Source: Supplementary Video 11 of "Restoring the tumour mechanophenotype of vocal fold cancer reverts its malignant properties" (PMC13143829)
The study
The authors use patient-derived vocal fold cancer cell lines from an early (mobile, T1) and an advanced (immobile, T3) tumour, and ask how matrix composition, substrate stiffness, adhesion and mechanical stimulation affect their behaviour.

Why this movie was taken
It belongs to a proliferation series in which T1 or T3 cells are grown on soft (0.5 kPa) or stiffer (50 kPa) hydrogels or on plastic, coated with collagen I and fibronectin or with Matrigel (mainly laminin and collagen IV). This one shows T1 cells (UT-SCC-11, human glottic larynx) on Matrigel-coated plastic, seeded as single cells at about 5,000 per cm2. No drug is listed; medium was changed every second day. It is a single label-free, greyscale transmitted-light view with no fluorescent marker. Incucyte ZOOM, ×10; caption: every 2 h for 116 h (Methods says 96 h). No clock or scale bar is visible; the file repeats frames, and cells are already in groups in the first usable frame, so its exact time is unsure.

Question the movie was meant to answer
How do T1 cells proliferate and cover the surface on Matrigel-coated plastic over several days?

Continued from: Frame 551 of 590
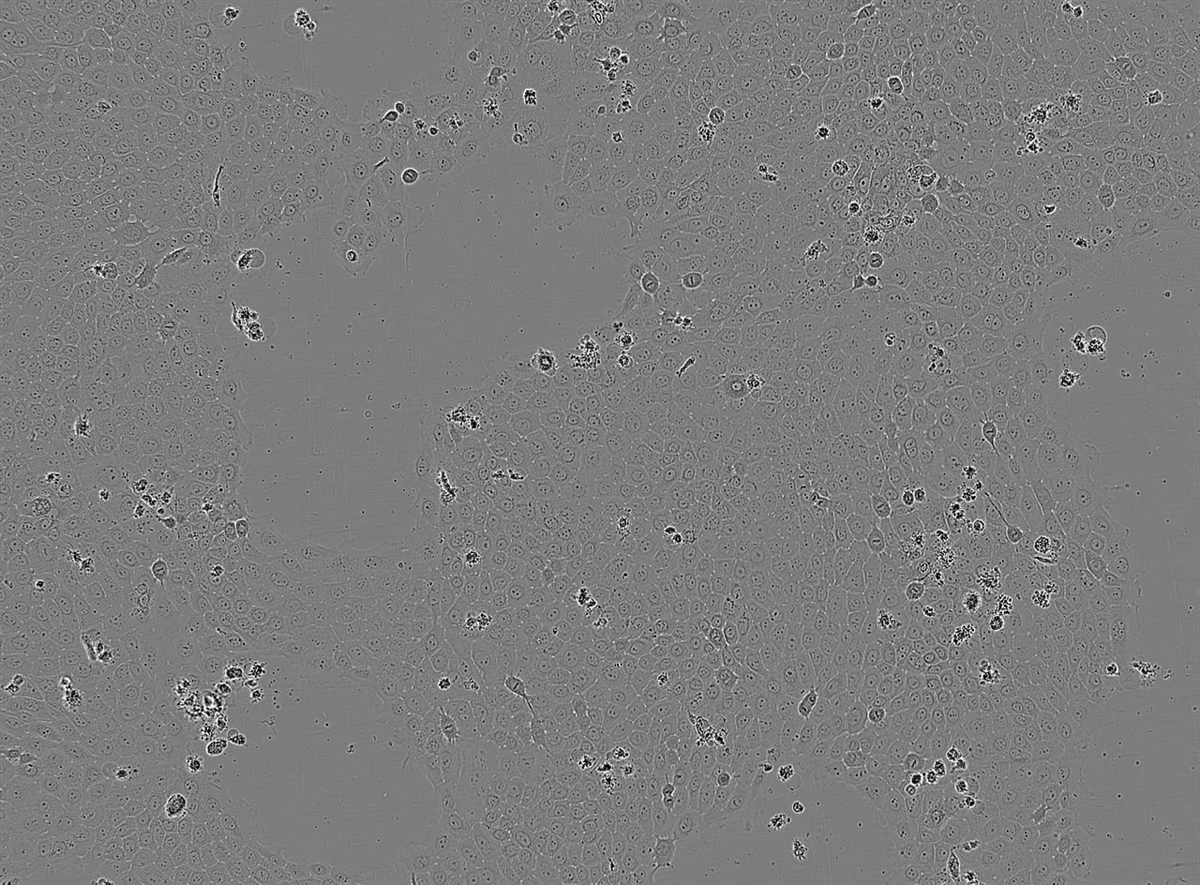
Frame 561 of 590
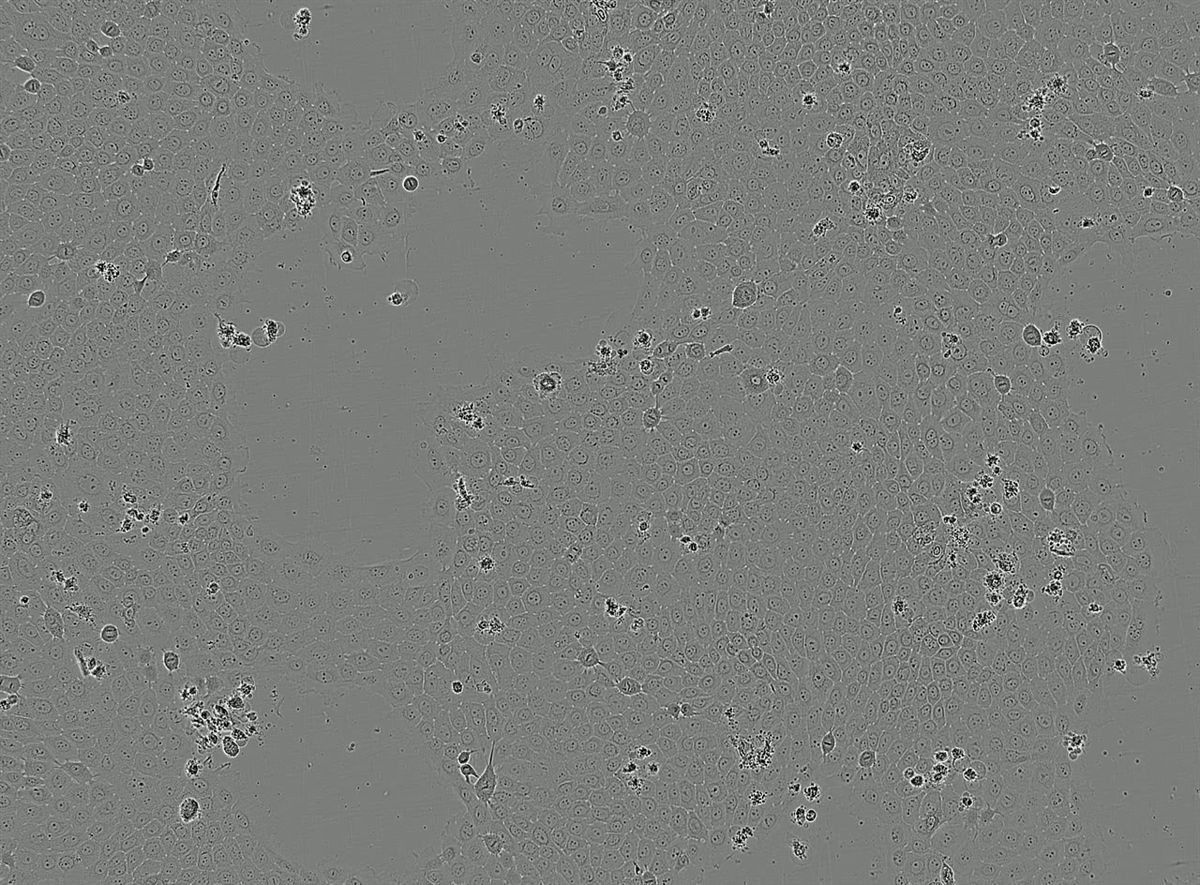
The right-hand part of the epithelium keeps flowing outward, and its outer margin now advances with it over open matrix. The convex margin advanced about one cell width. Behind it, the rod, the vacuole-like cell and several corpse clumps moved the same way, although debris on bare matrix mostly stayed still. The sheet's uppermost part still moves upward, so flow probably follows whichever free edges pull hardest, with division adding cells behind.

Neither bay shrinks meanwhile. The lower-left bay's border nearest this sheet has withdrawn locally, and a dark, stretched cell stands at its rim beside small rounded bodies. A smooth, taut edge has also formed where the central bay meets the lower sheet, suggesting renewed tension.

Many grouped plate-bearing cells have given way to flat epithelium, favouring completed division, and others now stand out near the outer rim. Yet a blebbed mass has appeared in the left sheet where rounded cells stood, so loss continues.

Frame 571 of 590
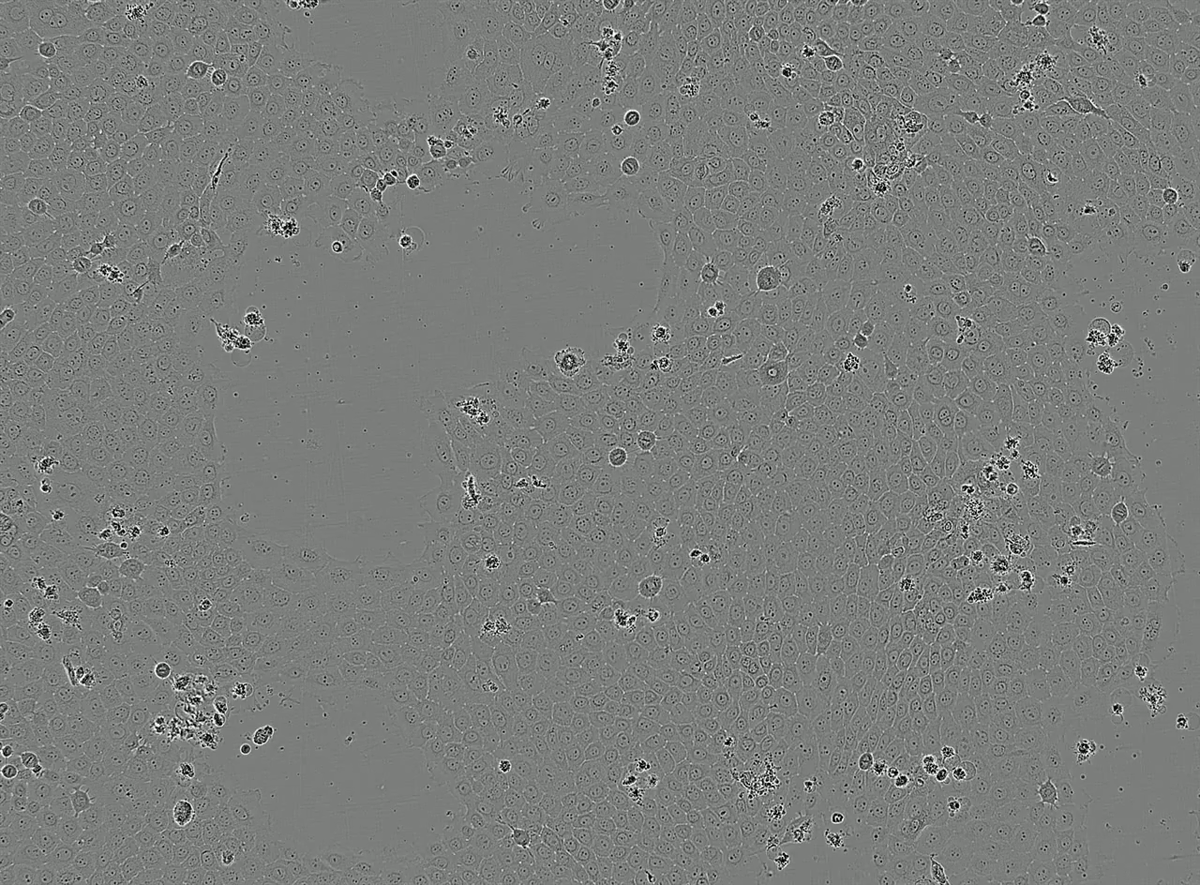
The epithelium is gaining ground at its outer side while the central bay is being pulled wider. In the right-hand sheet, the rod, the vacuole-like cell and neighbouring corpse clumps moved outward together by about one cell width, and the outer margin advanced with them. At the outer bay, the taut arc has given way to ragged, thinly spread cells reaching into the matrix, so protrusion probably regained the upper hand there. Meanwhile the flanks of the central bay drew apart and its area grew by about a tenth, as if each sheet pulls its rear cells along faster than they can crawl inward.

The lower-left bay does better: its border has re-flattened without the stretched cell, and cells may again bridge its bottom edge.

Earlier plate-bearing cells in the right-hand sheet have yielded flat ones, a small rounded pair deeper inside suggests new daughters, and fresh plate-bearing cells stand out near the outer rim. Small dark, rounded cells on the narrow bridge above the central bay could be dividing or loosening.

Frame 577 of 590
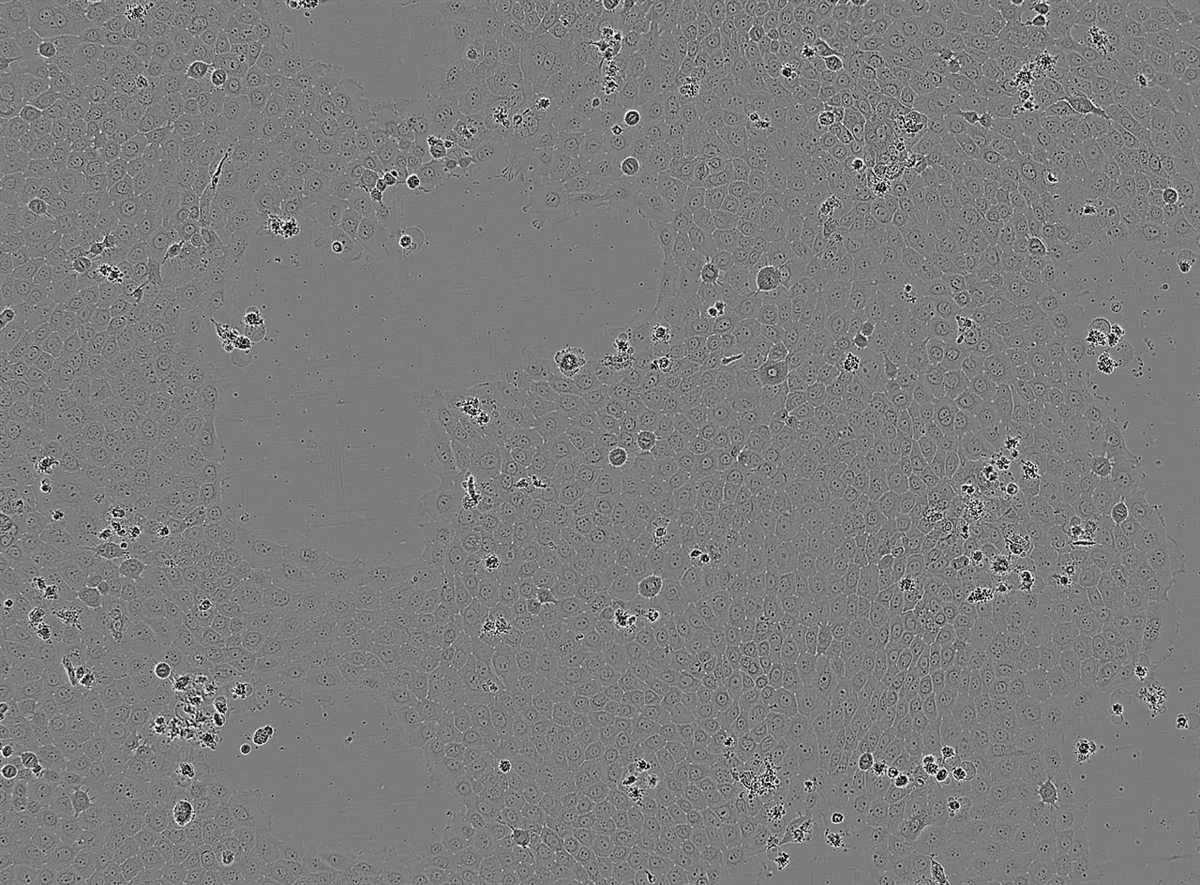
The epithelium shows no visible change here. Every mitotic-looking cell, ruffle and corpse clump keeps its form and place. Rounded mitotic cells and lamellae should look different after even one 2 h step, so these are repeats of one time point. They do not show that cycling or migration has paused, and the small dark cells on the narrow bridge remain unresolved.

The held state does show how coverage is shared out. In the strip separating the central and lower-left bays, cells near the free edges are broad and flat with widely spaced nuclei, while cells farther inside the sheets are packed more tightly. Spreading at the margins therefore probably covers much of the newest ground, with division supplying cells behind. Open matrix remains, so the sheet is still short of confluence.

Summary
T1 cells grow as a cohesive carcinoma epithelium. Rim cells crawl and spread over the matrix, junctions probably draw followers along, and division supplies new cells. Each 2 h image fills ten frames, so the notes run from about 50 to 114 h after the first image.

The cells began as scattered singles and loose groups that gathered into islands while coverage stayed at a fifth of the field or less until about 46 h. At frame 251 (~50 h) separate islands sat on mostly bare matrix (coverage about 22%). Islands then moved, fused and divided; by frame 401 (~80 h, about 44%) large sheets had nearly met, and around frames 411–421 they joined. The enclosed pocket closed by frame 451 (~90 h), mainly behind thin lamellae. Around frame 461 a probable medium change scattered corpses without breaking the sheets. By frame 481 (~96 h) a connected epithelium covered about two thirds of the field, and at frame 541 (~108 h) only a few large bays remained. The sheets flowed as units, and edges advanced in some places and retreated in others. Mitotic-looking cells and deaths persisted, and the last image (~114 h, about 86%) was still short of confluence.

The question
The movie answers this partly. Coverage plainly rose from scattered islands to a broad epithelium with open bays (frames 251, 401, 481, 541 and 577), through division, spreading, migration and fusion together. Plate-bearing cells (frames 361, 401 and 521), and rounded cells replaced by pairs (frames 361–381 and 411–421), support real proliferation, including inside packed sheets.

The rate of cell division remains unmeasured. Cells crossed the field edges in both directions, the view jumped, and individual cells were not counted. Area also overstates cell number where rim cells spread widely. In single companion fields measured the same way, T1 cells on collagen/fibronectin-coated plastic reached about 70% and T3 cells on Matrigel-coated plastic filled the field by about 80 h, from similar starting coverage. One field each cannot establish an effect of matrix or tumour stage, and stiffness was not compared.

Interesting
The sheets flow, and the flow changes direction. Right-hand cells and the corpses they carry moved upward, partly toward the central gap, through frames 401–521, by roughly half to one cell width per 2 h. They swung outward around frames 531–551 and kept going to 571, while the left sheet turned the opposite way. The central bay shrank until frame 541, then widened by about a sixth. Free edges may compete in a tug-of-war through junctions; however, other keratinocyte sheets flow coherently without any free edge (PMC6131553). I am confident of the flow, moderately so of the cause. Velocity mapping with traction microscopy, E-cadherin depletion and blocked division would separate pulling from pushing.

Some cells apparently die in or just after mitosis: blebbed masses replaced plate-bearing cells at frames 521 and 551. This could reflect chromosome segregation errors. Confidence is low to moderate, because 2 h sampling loses cell identity. Labelled histones and a caspase reporter, imaged every few minutes, would test it.

One vacuole-like cell stayed in the lower sheet and then the joined epithelium from about frame 251 to 577, some 64 h, without obvious division or death. It might hold an engulfed neighbour, or be swollen or senescent. Its long failure to divide fits senescence but does not prove it. Confidence is low. Mixing two differently labelled populations, with membrane and lysosome markers, would reveal cell-in-cell structures; senescence staining would test the alternative.

